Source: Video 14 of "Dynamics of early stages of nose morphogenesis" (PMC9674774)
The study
The author films living chicken embryos by time-lapse microscopy, and tracks tissue movements in some films, to study how the nose region and neighbouring face parts take shape. For later stages, embryos are dissected so that the face can be seen in profile to frontal view.

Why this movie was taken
It covers the eye region of the head, as background to the work on the nose. It is a single panel in white light at 5X, with no staining or fluorescence; a double slit is used to enhance contrast, so grey levels do not report any marker. No genetic or drug treatment is mentioned. The view is given as frontal (a figure montage calls it three-quarter facial). Stated duration 6 h; 88 frames, so roughly 4 min per frame if evenly spaced. No clock or structure labels are printed. Scale bar 500 µm. The exact starting stage is not given.

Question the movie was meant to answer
How does the surface of the eye region change shape over these hours, and how is it oriented relative to the rest of the face?

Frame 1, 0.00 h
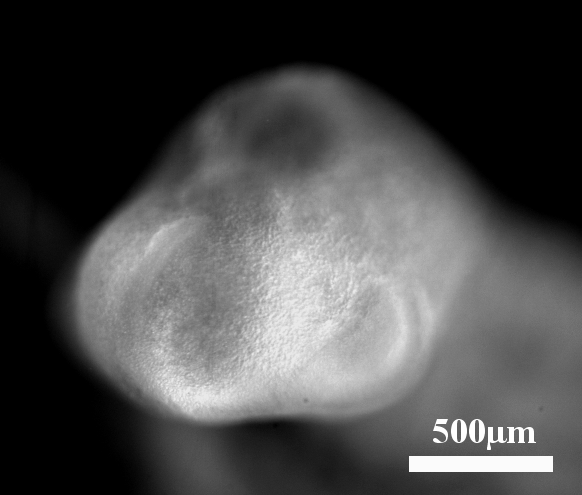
This is the head of a living chicken embryo, in which a thin surface ectoderm covers the brain vesicles, the eyes and the mesenchyme between them, much of it known from other work to come from neural crest. In chick, each optic vesicle grows out from the forebrain and touches the ectoderm, which thickens as a lens placode; the two layers then fold together into a lens and a two-walled optic cup. The lens placode starts to sink at about stage 14 and the nasal placode, in ectoderm close to the eye, only at about stage 17 [PMC4736041], so eye and nose fold in one continuous sheet but at different times. The movie asks how this sheet bends over about six hours, and how the eye faces relative to the rest of the face.

At the start the head already has relief. Two rounded lobes flank a shallow notch, and the dark rounded area at the opposite end is probably a fluid-filled brain vesicle. One lobe carries nested curved rims around a smooth interior, probably the thick wall of an optic vesicle or shallow cup with ectoderm outside it; no lens outline can be seen within. The other has an oblique ridge beside a shallow hollow, possibly the opposite eye margin or nasal territory. The ectoderm between them is finely pebbled, probably reflecting cell-scale relief. No obvious eye pigment is visible, which fits an early stage, but unlabelled contrast cannot establish tissue identity.

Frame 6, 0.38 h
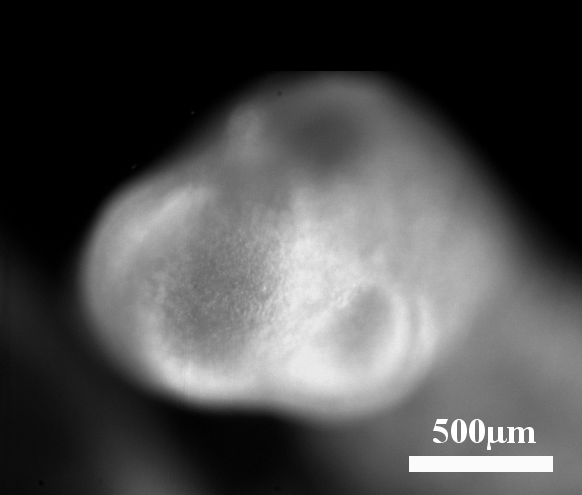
The whole head mostly turns and tilts slightly over these 23 minutes, with little sign yet of large-scale growth. The lobe with the oblique ridge rises relative to the lobe with the nested rims, and the dark brain region shifts sideways. Both lobes and the notch persist, so much of this looks like repositioning of a connected head, perhaps from slow unbending or settling of the embryo.

Within the nested rims, the central hollow becomes steadily darker and more sharply bounded. This strengthens the idea of a cupped epithelium there, probably the eye with its lens region. Known placode folding combines apical narrowing with cell elongation, so real deepening is possible, but the tilt also changes how the slit light strikes the wall and could produce the same shading.

The ectodermal pebbling fades mainly because the surface leaves focus, so it does not show cells flattening. It smears briefly near 0.30 h, suggesting movement during exposure, possibly from the heartbeat.

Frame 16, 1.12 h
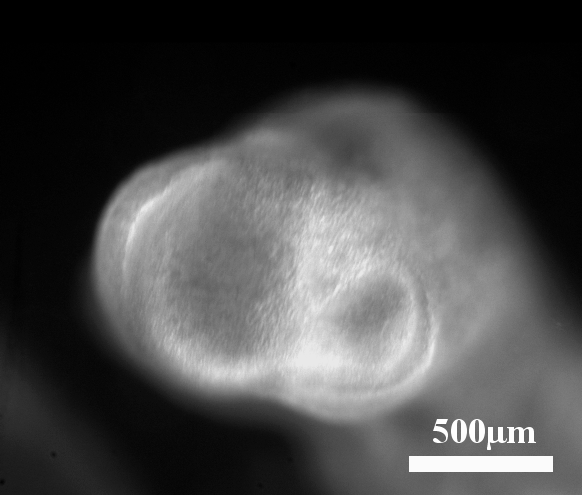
The head keeps turning slowly, bringing the edges of both lobes into a different view, while the eye keeps its rimmed hollow. The far lobe's oblique ridge becomes a longer arc running parallel to its outer margin, mostly after 0.75 h. It could be the opposite optic cup's rim or a brain wall seen edge-on. That lobe's outer edge shifts inward by roughly 40 µm and the near eye's rims shift the same way, outward by some 30-50 µm, while the dark brain region shifts sideways and flattens. The two edges move together rather than apart, which is what turning and drift would give and growth would not.

Around the near eye, the rim now reads as a more continuous ring, and the hollow within it lies more obliquely. From about 0.8 h a faint curved step appears inside the hollow, along the side away from the face. It may be the first visible edge of a lens placode or shallow pit, but the ectoderm has just come back into focus and the viewing angle is changing, so its appearance need not date its formation.

The ectodermal pebbling is sharp again by 0.52 h, confirming that its earlier loss was a focus effect. Its streaking at 1.12 h again suggests movement during exposure. The broad dark area under this ectoderm may be the fluid-filled forebrain between the eyes, rather than a surface hollow as I first suggested.

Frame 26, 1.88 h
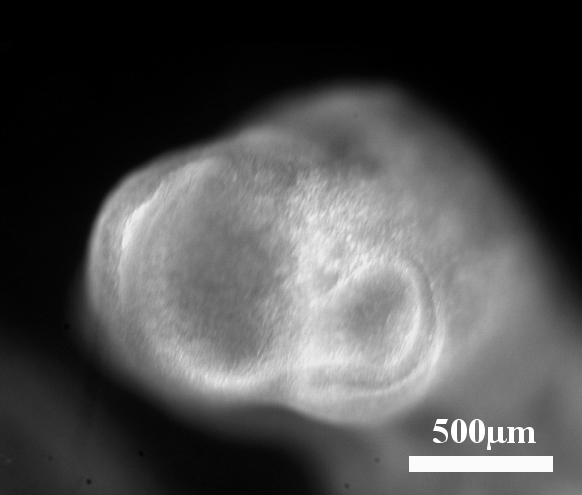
The head reverses its turn and begins to rock back, by about 3° over these 45 minutes. The outer edges of the far lobe and the near eye move apart by roughly 25 µm each, mostly after 1.50 h, but this fits the turn: the crown slides toward the far-lobe side as the base slides toward the eye, and the eye side rises as the far lobe sinks. A small apparent enlargement of 2-3% remains across the surface. Tissue growth and fluid pressure inside the brain, known to enlarge the chick brain at early stages [PMC7618324], could contribute, but a slight tilt of a rounded head would look the same.

In the near eye, a groove emerges between two nested rims on the side beside the notch, and the hollow looks rounder. It probably separates the optic vesicle or cup wall from the ectoderm outside it, although a more face-on view would also reveal it. The faint curved step inside the hollow persists, now easier to follow, so it is probably a real surface feature of the eye.

Between the eye and the pebbled ectoderm, a small uneven crease appears from about 1.50 h. It may be local folding, but is too faint to call a nasal pit.

The pebbling runs unbroken over the far lobe's dark area, supporting fluid beneath intact ectoderm.

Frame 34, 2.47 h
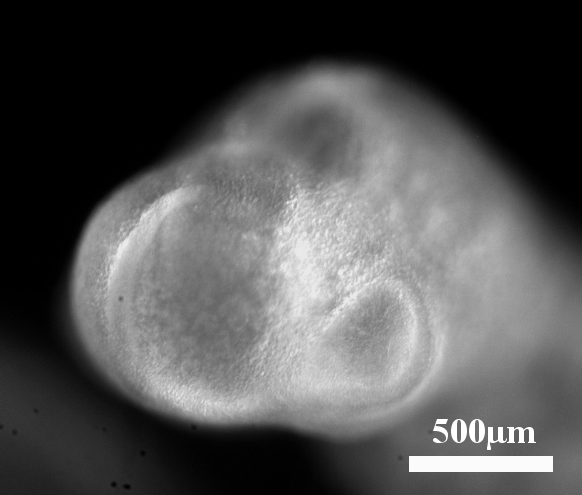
The head tilts quickly, carrying its front surface down toward the base and bringing the crown into view. The forebrain surface slides about 120-140 µm in 35 minutes, most near its middle and less toward the base and the eye (60-95 µm), while the crown's outline rises by about 80 µm. A rounded head turning about its width moves in this way, fastest on the face nearest the viewer, so the apparent lengthening and the far lobe's 55 µm outward shift are probably tilt in the main, not brain growth. The forebrain's lower edge descends farther than the eye's, so the notch becomes shallower. The eye's hollow changes size little.

At 2.40 h, deeper focus shows the far lobe's smooth outer contour with the bright arc lying inside it, still visible when the ectodermal pebbling blurs. The arc is therefore probably an internal boundary, favouring a forebrain vesicle wall around a fluid-filled lumen over an opposite eye rim. The dark crown region becomes rounder and better bounded, consistent with another brain cavity turning into view.

In the eye, the faint step vanishes at this deeper focus and returns faintly with the surface pebbling at 2.47 h, so it probably lies in or near the ectoderm. The crease beside the eye and the groove in its lower rim both fade as focus shifts, so neither provides evidence of progressive folding.

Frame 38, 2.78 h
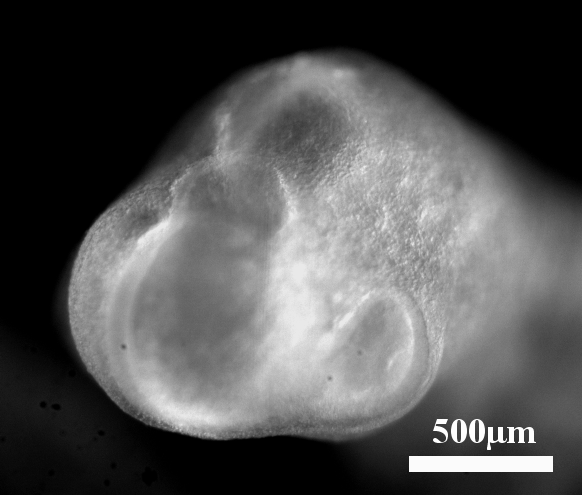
The eye's smooth surface gains its first sharp fold. From about 2.55 h a short bright crescent stands out within the hollow, near the outer rim, and brightens by 2.78 h. It lies where a faint curved step was seen before, and the ectoderm over and beside the eye is pebbled and sharp when it first shows. This favours a surface edge becoming steeper, as the margin of a sinking lens placode would, though the head is still tilting and the slit light may be catching the edge at a better angle.

Over the far lobe, the plane of focus sinks below the surface. As the ectodermal pebbling there blurs, the arc resolves into a smooth band roughly 80 µm thick around the dark interior. This strengthens the forebrain reading: probably neuroepithelium seen edge-on around a fluid-filled lumen, with surface tissue outside it. Toward the crown, two sharp ridges now pinch the dark interior into a smaller compartment, and another ridge lies beside the crown cavity. They probably mark constrictions between brain vesicles, which in chick are known to divide the early brain, but they sharpen with focus, so they need not have just formed.

The crown rises and the far lobe's lower edge descends, each by about 50 µm, and the notch nearly flattens, while the near eye's outer edge stays put. Surface marks keep sliding toward the base, so this is mainly continued tilting.

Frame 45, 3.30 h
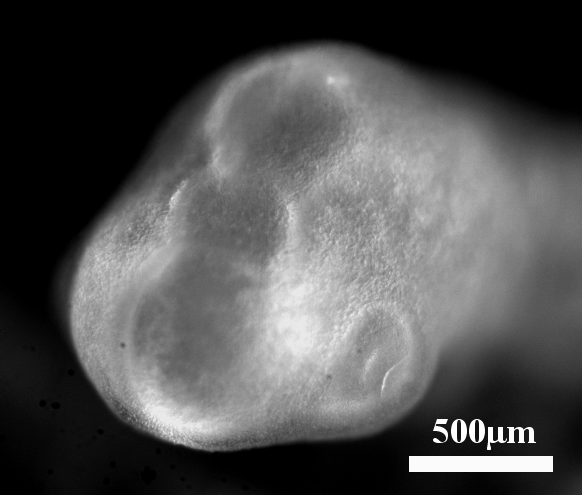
The eye now carries two folds. The crescent survives refocusing and becomes a sharp line, roughly 150 µm long, and from about 3.1 h a second, fainter arc appears on its face side, about 70 µm away. Nearby ectodermal pebbling is in focus, so both are probably real creases near the surface. At the opening of the movie, when the head lay at a similar angle, the eye showed neither, although its rim was then softly focused. Tilt alone is therefore a weaker explanation than before, and I favour a lens placode that is sinking to form a pit, with the second arc perhaps the lip of the optic cup around it. Known placode sinking in chick depends on apical narrowing and cell elongation [PMC4736041], which this contrast cannot show.

The head keeps tilting relative to the neck, swinging the brain's chain of compartments into fuller view. The blurred outline on the neck side rises by roughly 150-200 µm, starting before the refocusing near 3.00 h, while the head's outer edges move far less. This supports slow tilting or unbending over growth as the main motion.

The crown cavity now reads as a broad, rounded chamber, separated by paired ridges from a middle compartment and then the far lobe. Three chambers in series fit midbrain, diencephalon and anterior forebrain, though I am inferring these names from position. Its apparent enlargement is probably mostly viewing angle.

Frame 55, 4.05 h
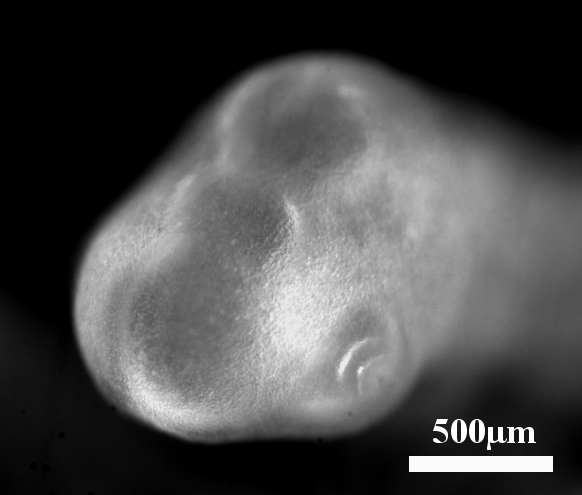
The eye's two folds become the main feature of its surface. The arc nearer the face brightens and lengthens, from covering about 75° of a circle to about 115°, while the other becomes hooked around a small round spot. They stay about 65-75 µm apart and travel with the eye, so they are stable tissue folds. The layout probably places a sinking lens, marked by the hook and spot, inside the lip of an optic cup. The arc lengthens at nearly constant sharpness, which favours a fold extending around the lens, although the eye is turning at the same time and may be exposing more of it.

The head rocks the other way again, by about 5°, carrying the eye inward toward the face. Over 45 minutes the eye's outer edge shifts inward by about 55-70 µm, the crown-to-base span shortens by about 5%, mostly after 3.53 h, and the blurred neck outline drops back by roughly 65-90 µm. Surface distances shrink by about 3-5%. Rotation or settling explains this better than growth, which would not shrink the outline, and it means the earlier apparent enlargement was probably also tilt.

The ectoderm over the forebrain returns to focus as a continuous pebbled sheet, which hides the brain wall again.

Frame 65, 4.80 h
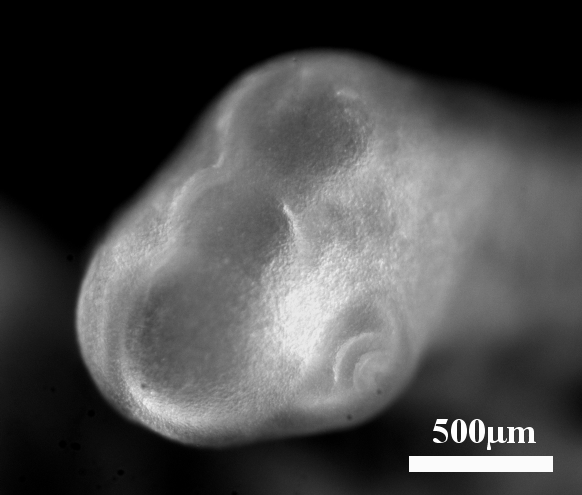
The eye's folds settle into a concentric pattern. By about 4.20 h the hooked crease forms roughly half a ring around the small round spot, about 150-160 µm across if completed, and the other arc curves around it. Their highlights dim by 4.80 h as the eye leaves sharpest focus, while the spacing stays at about 65-80 µm. This layout fits a lens pit or young lens vesicle inside an optic cup rim. Known apical narrowing of lens cells could round such a pit, but the inner ring reads longest exactly when the eye is sharpest, so completion of the ring is partly a focus effect, and closure is not shown.

The head's outer edges stay within about 25 µm, but the head is still rolling back slowly, by about 2°. The forebrain surface slides some 50-70 µm toward the base while the eye moves about 10-15 µm the other way. The eye's pattern therefore holds through a small roll rather than depending on one pose.

The brain's three chambers keep their sizes. Their constrictions stay recognisable while focus wavers, including a sharp notch between crown and middle chambers, supporting stable divisions of the neural tube. I see no clear brain expansion.

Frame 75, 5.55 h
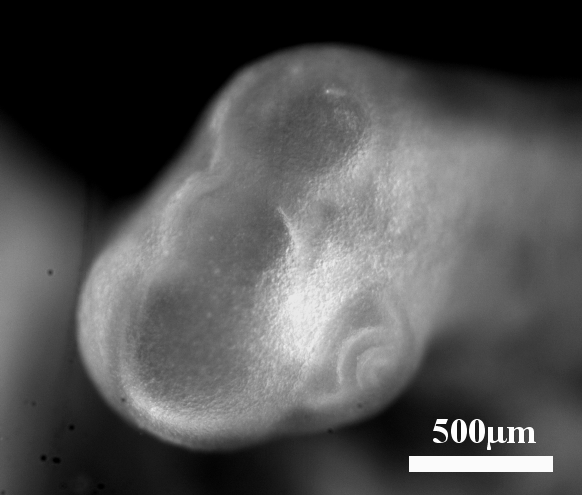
The eye's folds persist as the head rolls slowly, by about 3°, with its outline almost unchanged. The small round spot keeps its partial ring and the surrounding arc stays about 70-80 µm away, now a broader, smoother band. This supports a lens pit or young vesicle seated in an optic cup, but the ring still looks open on one side, and I see no definite further closure. In chick, the ventral half of the eye is known to finish folding about a day after the dorsal half [PMC3628928], so an incomplete cup would be expected, though the curve of the head could equally hide its far side.

Over the forebrain, focus alternates between two layers. Around 5.03-5.18 h the pebbled ectoderm and scattered bright specks are sharp. By 5.32-5.40 h the curved wall and its inner boundary are clearer. This again favours thin ectoderm over a neuroepithelial wall. The specks may be rounded, dividing or shed cells, but this contrast cannot identify them.

The crown's outline rises about 20 µm while its surface marks shift sideways by about 30 µm, and the outline looks slightly more waisted between crown and middle chambers. The roll explains this at least as well as slow vesicle expansion against a constriction. The brightening beyond the forebrain lies outside the head, so it does not report tissue growth.

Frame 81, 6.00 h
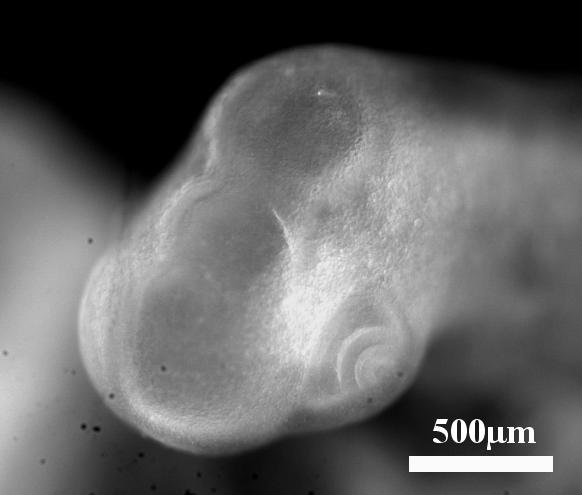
The head changes little over the last 27 minutes, and the eye keeps its concentric folds, consistent with a lens pit or young vesicle inside an optic cup. The inner ring is crisper at 6.00 h, with its spacing from the outer arc still about 65-75 µm. Because the constriction ridges between brain chambers sharpen as the forebrain's surface specks blur, deeper focus explains this better than further lens closure.

Surface marks over the crown shift about 30 µm toward the outer contour and the chamber ridge about 20 µm, while the eye barely moves. This continues the slow roll of the head. The forebrain's lower edge descends only about 20 µm, too little to establish growth.

The new stripes along the forebrain's flank follow the advancing background light, so they are probably not folds. The dark spots over forebrain and eye drift independently of the tissue and are not pigment.

The eye ends as an almond-shaped set of folds beside and behind the forebrain. The lens faces obliquely sideways, and the almond narrows at one end toward the crown and at the other toward the notch below the forebrain, where nasal and oral tissue probably lies. No nasal pit is demonstrated, which fits a lens still forming, since the nasal placode is known to sink several stages later [PMC4736041].

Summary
The early chick head is a thin ectoderm over brain vesicles and eyes. From other work, the lens placode sinks together with the optic vesicle to make lens and cup, by apical narrowing and cell elongation [PMC4736041], while fluid pressure helps enlarge the brain [PMC7618324].

The main event is folding of the eye surface. It began as a smooth rimmed hollow, probably an optic vesicle or shallow cup. A faint curved step showed within it from about 0.8 h, sharpened into a crescent from 2.55 h, and gained a second arc on its face side from about 3.1 h. By 4.2 h the inner crease made about half a ring around a small spot and the outer arc curved around it. This is probably a lens pit or young vesicle within an optic cup lip. It persisted to 6.0 h without demonstrated closure.

Meanwhile the head rocked, about 11° one way by 1.1 h, back by 3.3 h, about 5° forward by 4.05 h, then slowly back. The apparent lengthening at 1.9-2.5 h was probably mostly tilt, because the surface moved like a turning rounded head and the enlargement largely reversed. Deeper focus at 2.4-2.8 h revealed walls around three probable brain chambers, so the far lobe's arc is probably forebrain wall.

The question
The movie answers both parts, with limits. For shape, the eye surface went from a smooth hollow (0.00, 1.88 h), through one crescent (2.78 h) and two folds (3.30 h), to concentric folds (4.80, 6.00 h). Real infolding is the best reading: the creases appeared while surface ectoderm was in focus, and the eye had shown none when the head lay at a similar angle at the start, though it was then softly focused. Neither the rate nor the depth of folding can be measured.

For orientation, the eye ends as an almond-shaped set of folds beside and behind the forebrain, with continuous ectoderm between them. The lens faces obliquely sideways, and one end of the almond points toward the notch below the forebrain, probably nasal and oral territory. Its apparent facing changed mainly with the whole head, so rotation of the eye relative to the face is not shown. No nasal pit is demonstrated, as expected if nasal folding comes several stages later.

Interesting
1. The two eye folds stayed about 65-80 µm apart from 3.3 to 6.0 h, while the outer arc lengthened from about 75° to 115-130° of a circle. The fold may extend around the lens at a fixed distance rather than moving inward. I am fairly sure of the spacing, less sure of the identities or that the lengthening is not partly exposure by turning. Optical sections with lens (δ-crystallin) and retina (Pax6, Vsx2) markers would test this.

2. The brain constrictions remained recognisable through refocusing, and the crown's outline became slightly more waisted late on. Constrictions with aligned actin are known to deepen as chambers expand under pressure [PMC7618324], but the head's slow roll could explain the waisting. Draining or raising ventricular pressure during volumetric imaging would test this.

3. The head rocked back and forth by several degrees. This could reflect slow changes in body or membrane tension, settling of the preparation, or handling. I am sure of the movement but not its cause. Tracking fixed landmarks in several embryos, with the trunk tethered or free, would separate these.

